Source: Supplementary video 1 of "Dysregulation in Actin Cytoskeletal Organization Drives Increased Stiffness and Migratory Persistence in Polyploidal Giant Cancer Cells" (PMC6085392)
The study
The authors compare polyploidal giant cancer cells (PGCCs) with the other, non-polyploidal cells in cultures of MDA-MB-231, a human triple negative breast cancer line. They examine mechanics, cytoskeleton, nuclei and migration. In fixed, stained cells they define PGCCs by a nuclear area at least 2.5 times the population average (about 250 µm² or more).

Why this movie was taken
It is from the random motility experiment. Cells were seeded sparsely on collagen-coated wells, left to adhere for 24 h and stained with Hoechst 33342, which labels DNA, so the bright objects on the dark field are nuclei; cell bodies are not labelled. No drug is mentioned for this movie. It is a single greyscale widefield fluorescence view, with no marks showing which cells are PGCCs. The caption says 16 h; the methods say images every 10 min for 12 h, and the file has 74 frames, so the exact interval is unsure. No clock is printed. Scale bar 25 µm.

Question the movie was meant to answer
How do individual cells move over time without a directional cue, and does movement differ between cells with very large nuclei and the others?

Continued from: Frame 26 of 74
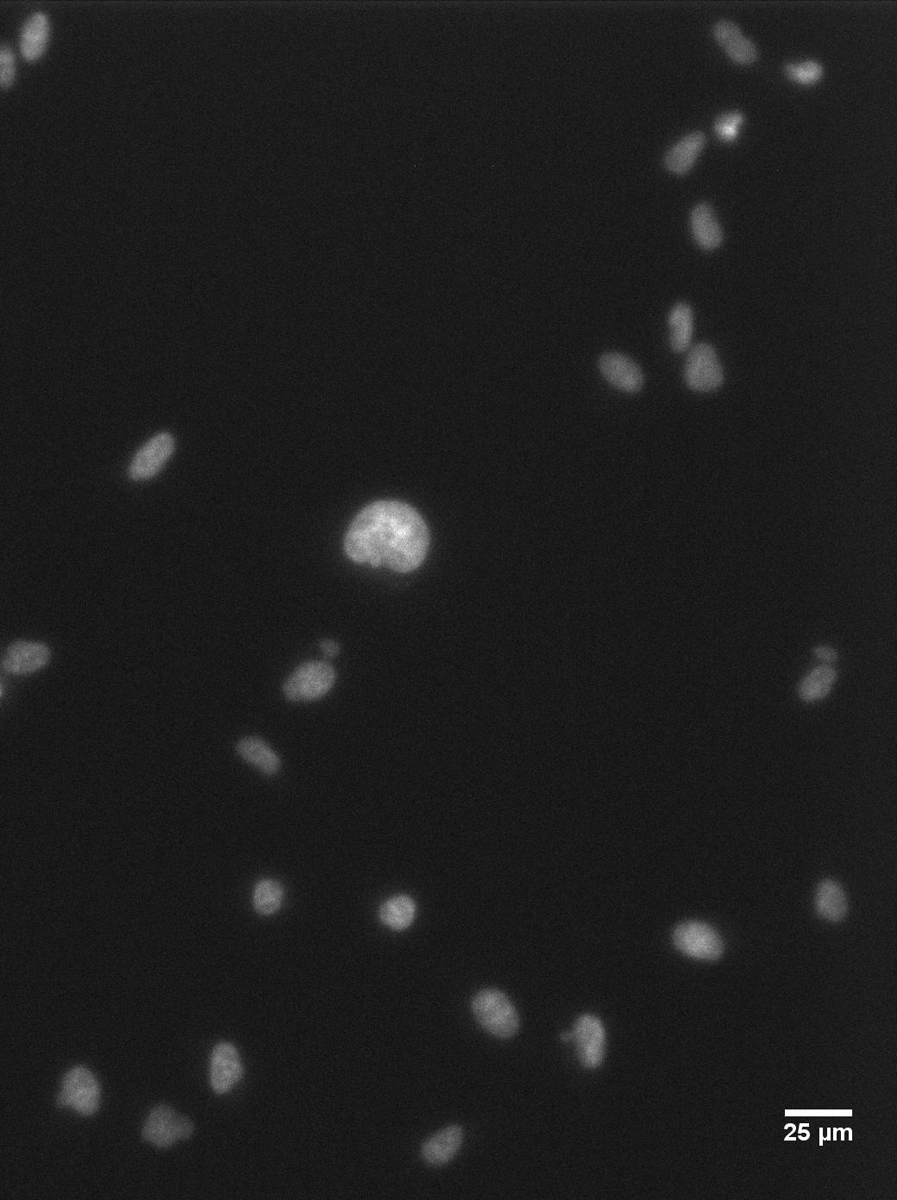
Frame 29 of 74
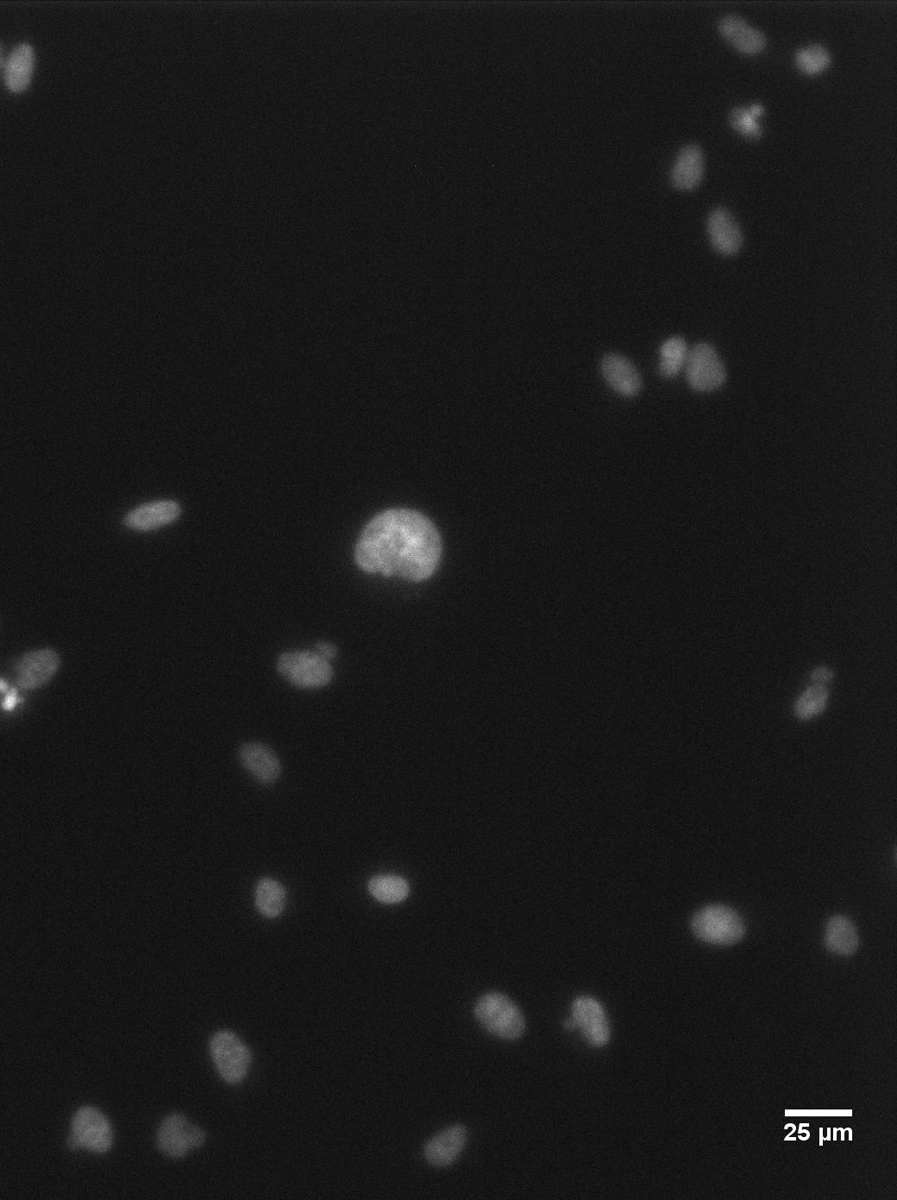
The giant-nucleus cell remains slow, not frozen: its nucleus creeps about 5 µm over three intervals (roughly 30–40 min) and keeps its size, notch and lobe. The reshaping has paused, so nuclear deformation and displacement seem only loosely coupled here.

Its upper-left neighbour leaves its slow phase, carrying its nucleus about 21 µm downward in growing steps (some 5, 7, then 10 µm). The nucleus swings nearly crosswise to this path, perhaps as actomyosin forces rotate it while the cell repolarises. The small round nucleus moves only about 1 µm, while the cell beside it heads back upward some 9 µm and its nucleus lengthens again.

Upper right, a slender nucleus moves about 11 µm between two others and shortens, possibly compressed there or tilting. Two micronucleus candidates close their gaps as their main nuclei shift, so contact alone does not show budding. At the left edge, bright fragments again move with the pale nucleus, supporting attachment or uptake without distinguishing them.

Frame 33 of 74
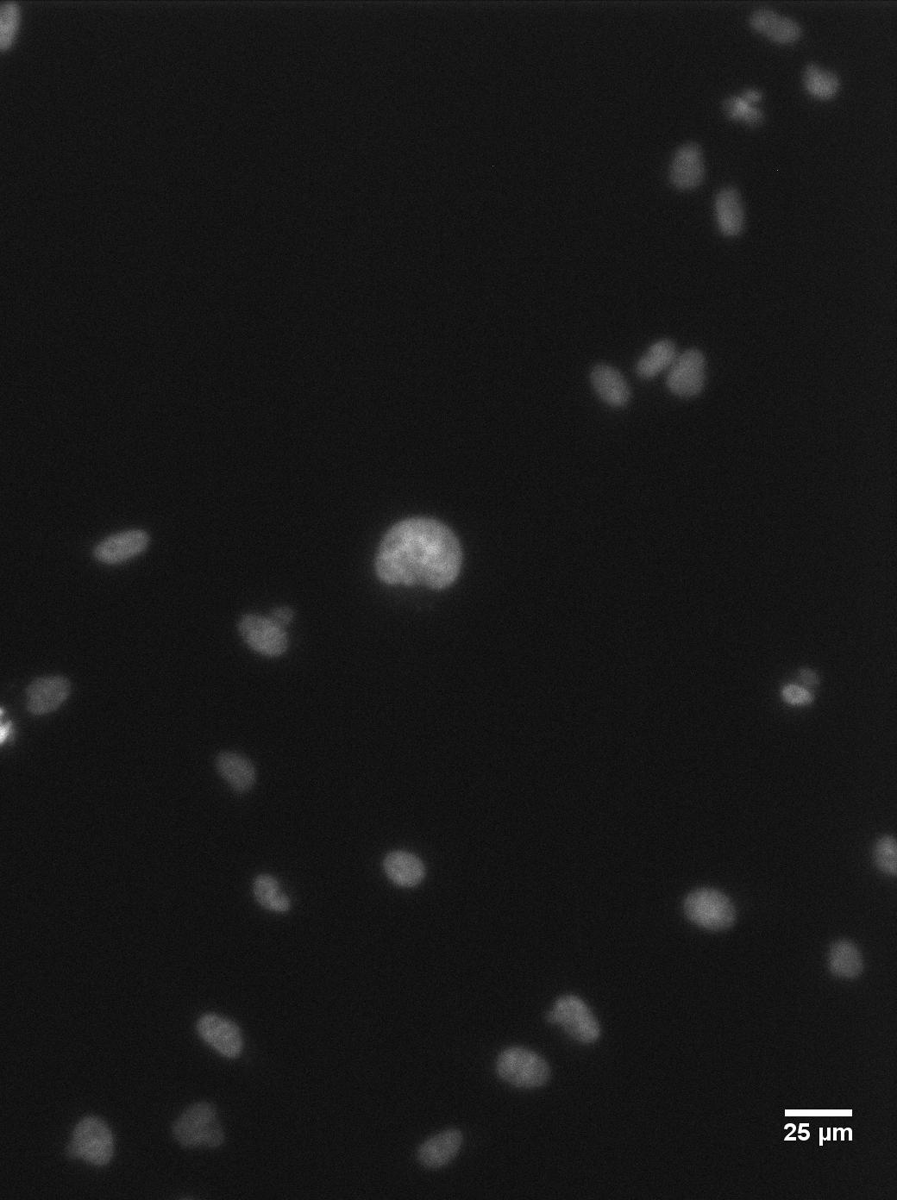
The giant-nucleus cell now makes slow but directed progress: its nucleus travels about 8 µm over four intervals (roughly 40–50 min), all toward the lower right. It keeps its size (about 32 by 27 µm), notch and lobe, so the cell can probably polarise, if weakly, and low motility is not fixed adhesion.

That puts it in the middle of the ordinary range for the first time: about half the other nuclei move less. The fastest still outrun it. To its lower left, one carries its nucleus and small DNA body about 20 µm the opposite way. The upper-left neighbour moves downward, then turns along its nuclear axis, about 16 µm in all.

Movement and deformation stay separable: the small, nearly immobile nucleus at lower left shifts only 1–2 µm yet becomes sharply indented, probably under local cytoskeletal force. The slender nucleus at upper right lengthens again, so its shortening was reversible.

At right, the nucleus with the micronucleus abruptly shrinks in outline and brightens while its total DNA signal hardly changes. Tilting, early mitotic condensation or pyknosis could explain this. At the left edge, the bright fragments move down with the pale nucleus but its gap from them widens, weakening uptake or tight attachment.

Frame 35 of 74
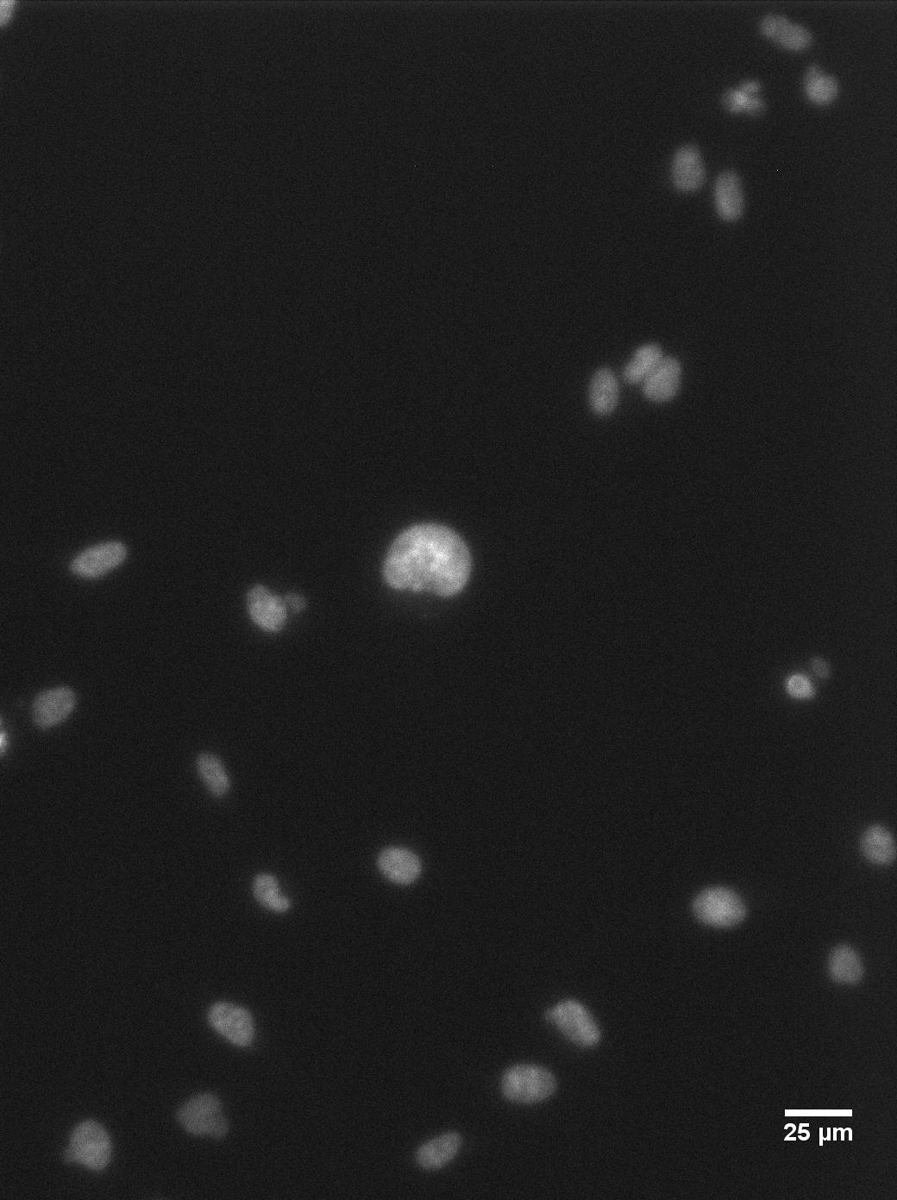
The giant-nucleus cell keeps creeping in its earlier direction: its nucleus moves about 4 µm farther toward the lower right over two intervals (roughly 20–26 min), with its broad shape and notch intact. This persistence suggests it has stayed polarised, with weak net traction or slow rear release limiting speed.

The cell to its lower left carries its nucleus about 10 µm upward while its small DNA body swings from above to beside it, again favouring a loosely coupled micronucleus. Farther left, another cell advances some 10 µm along its nuclear axis, mostly in the second interval. In the upper-right trio, one nucleus moves about 9 µm and presses closer to the slender one, possibly from cell contact. The sharply indented nucleus stays bent and put.

At right, the compact bright nucleus rounds from about 12 by 8 to 10–11 µm across, and its micronucleus separates further. A condensed chromosome plate turning toward us, or pyknosis, could explain this; no chromosome segregation is visible.

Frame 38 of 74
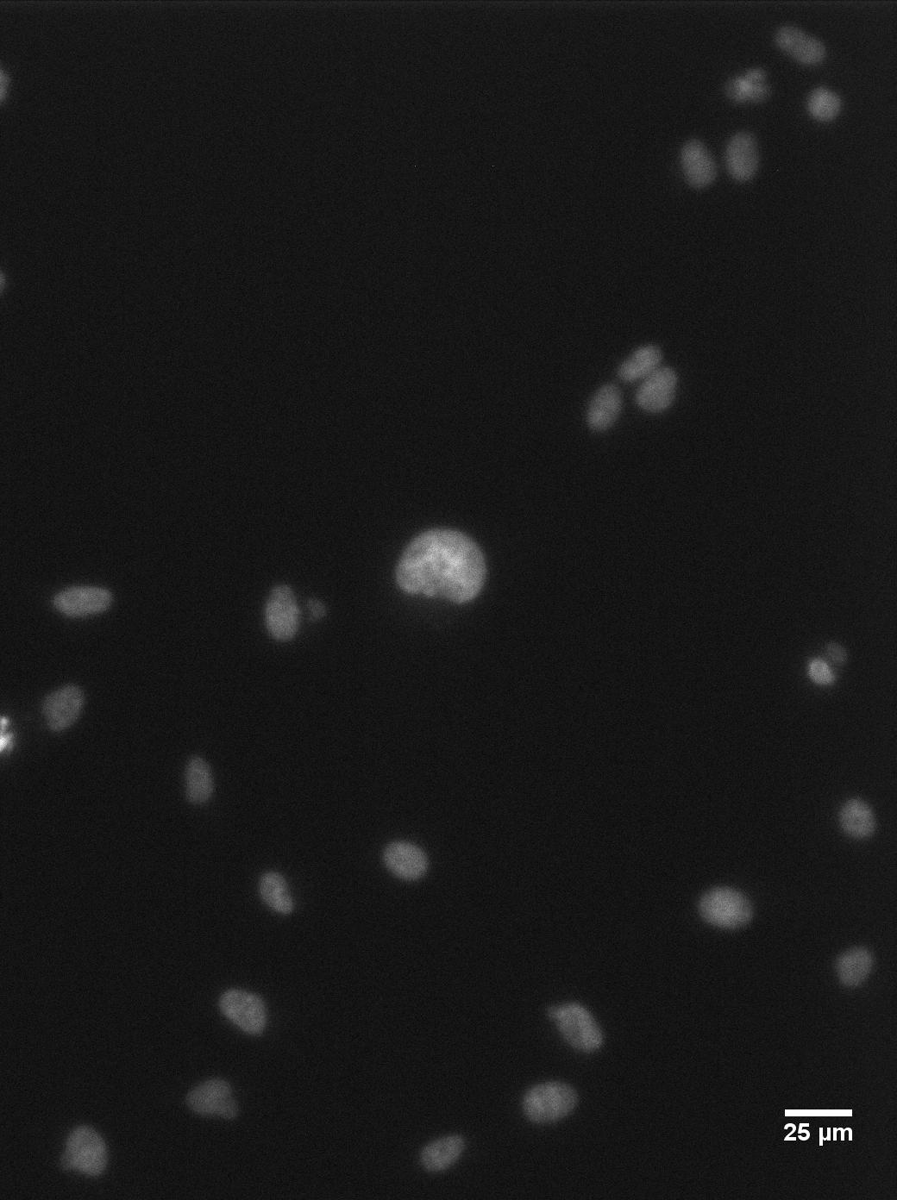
The giant-nucleus cell keeps its polarity: its nucleus moves another 5 µm or so over three intervals (roughly 30–40 min), mainly rightward, with its broad, notched shape intact. This extends the directional creep but at no more than 2–3 µm per interval, consistent with weak net traction or slow rear release.

Nearby, the cell at far left carries its nucleus about 17 µm downward in even steps while the nucleus turns crosswise to that path, so cytoskeletal torque and transport act together. In the upper-right pair, one nucleus glides about 15 µm past its neighbour, showing that proximity need not stop a cell. The sharply indented nucleus partly straightens while barely moving, so that deformation was reversible.

At right, the compact nucleus travels about 9 µm with its micronucleus and still shows no chromosome segregation. That movement weakens the mitotic reading, since dividing cells usually round up and stop crawling, but pyknosis or tilting remains possible.

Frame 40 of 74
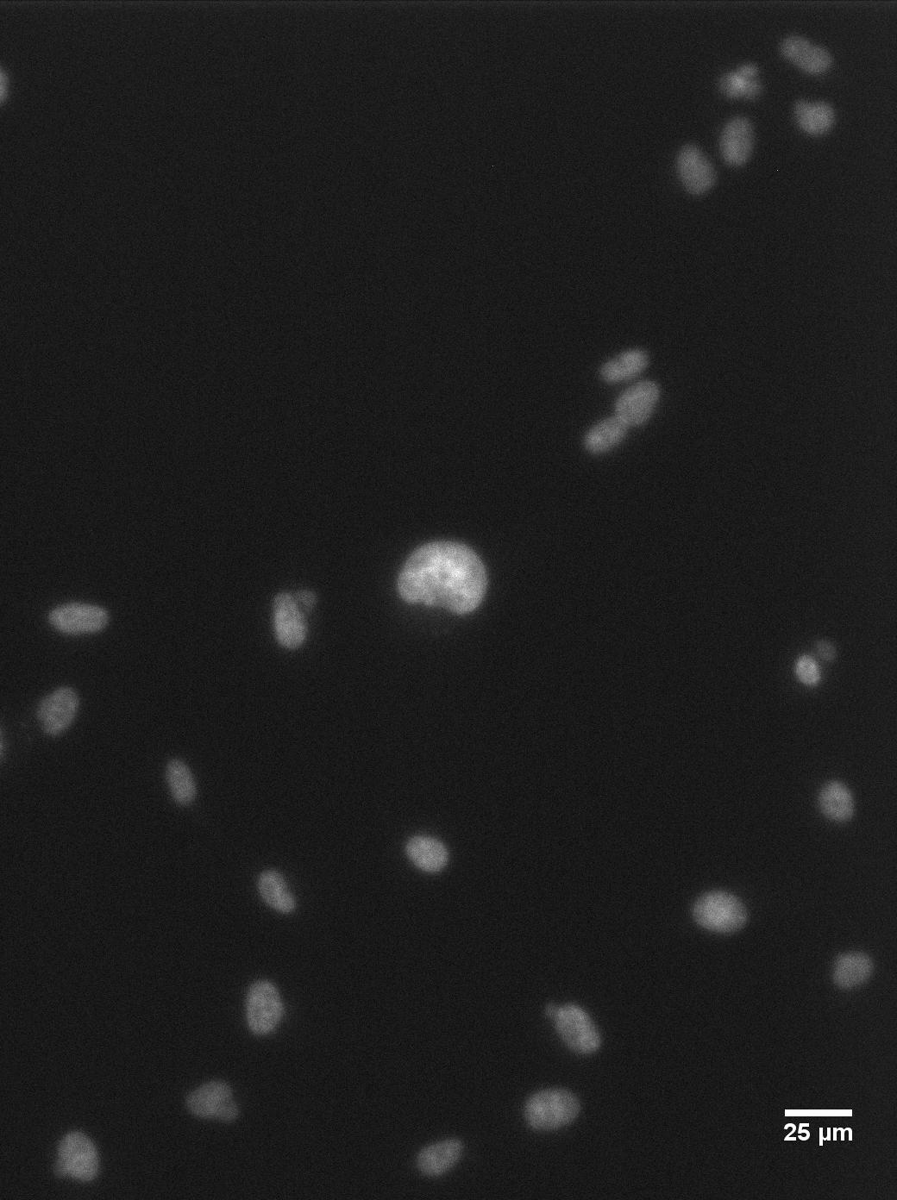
The giant-nucleus cell keeps creeping but bends its path: over two intervals (roughly 20–26 min) its nucleus moves about 4–5 µm almost straight downward, after its mainly rightward drift. Its broad, notched outline holds, so the cell probably shifted its traction slightly without strongly reshaping the nucleus.

In the trio above and to its right, all three nuclei move down or leftward by some 6–11 µm. The lowest swings from steep to shallow, mostly in the second interval, and meets its neighbour end to end. Pushing or adhesion between these cells could coordinate them, but matching headings by chance remain possible. Below the giant cell, another cell carries its nucleus about 8–9 µm rightward, speeding up, while the indented nucleus stays put.

The small DNA body left of the giant cell swings back above its nucleus and closes the gap, as a loosely coupled micronucleus can. At right, the compact nucleus travels another 5 µm with its micronucleus, which makes pyknosis somewhat less likely, though passive dragging is not excluded.

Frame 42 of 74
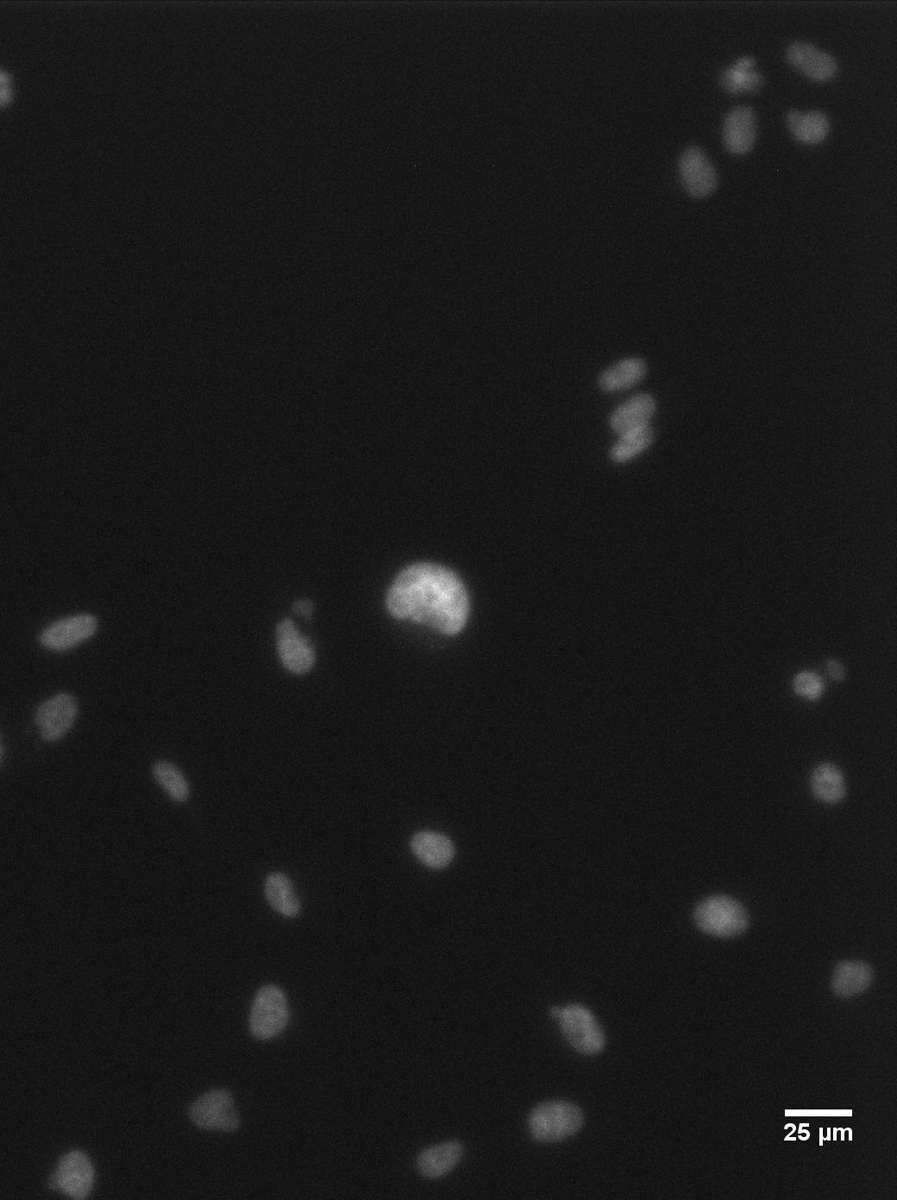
The giant-nucleus cell takes its fastest recent step. Its nucleus moves about 2–3 µm downward in the first interval, then some 7–8 µm toward the lower left in the second. Only about three of some two dozen ordinary nuclei match its 9 µm here; their median is near 3 µm, so the step is its own and not a shift of the field. The nucleus narrows slightly, from about 33 to 31 µm, and its notch broadens, as forward pull or rear release after stored tension could produce. Its earlier rightward heading has been lost, so "weak net traction" describes a phase of this cell rather than a fixed limit.

The cell to its left carries its nucleus about 9 µm downward while its small DNA body moves only about 4 µm, reopening the gap; this again fits a loosely coupled micronucleus. In the trio, the lowest nucleus slides some 10–13 µm rightward, mostly late, and tucks beneath its neighbour, so their end-to-end meeting did not hold them in place.

At right, the compact nucleus turns, dims slightly and moves about 6 µm downward with its micronucleus, making reversible tilting more plausible than pyknosis.

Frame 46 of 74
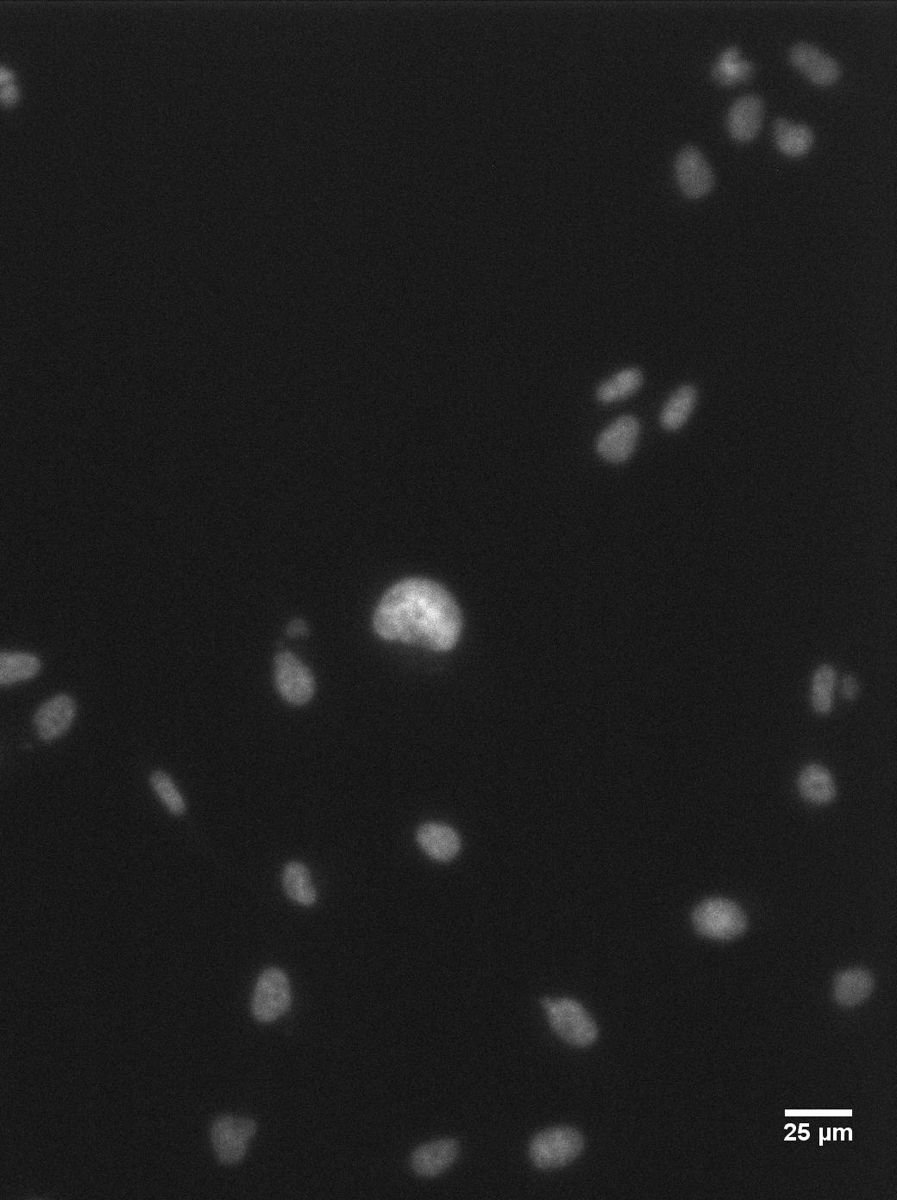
The giant-nucleus cell falls back from its burst to a slow creep, about 2 µm per interval, but keeps its new lower-left heading and ends some 7 µm away after four intervals (roughly 40–50 min). Its nucleus widens again from about 31 to 33 µm, perhaps as load relaxes after that step.

Even so, most ordinary nuclei now move less than it does, with a median near 4.5 µm, and only a few show faster bursts. In the trio, the lowest nucleus squeezes out from beneath its neighbour and travels about 22 µm up and rightward, mostly in the middle two intervals, while that neighbour moves about 11 µm the opposite way. Repulsion after contact could separate them, though independent crawling could too. Another cell, at far left, carries its nucleus over 20 µm and partly out of view.

At right, the compact nucleus lengthens to about 9 by 18 µm and dims, its micronucleus still alongside. This reversal argues strongly against pyknosis and mitosis, favouring a tilted or temporarily compressed interphase nucleus. Left of the giant cell, the small DNA body again lags its nucleus (7 versus 12 µm); the nucleus tapers toward it, so a thin link remains possible.

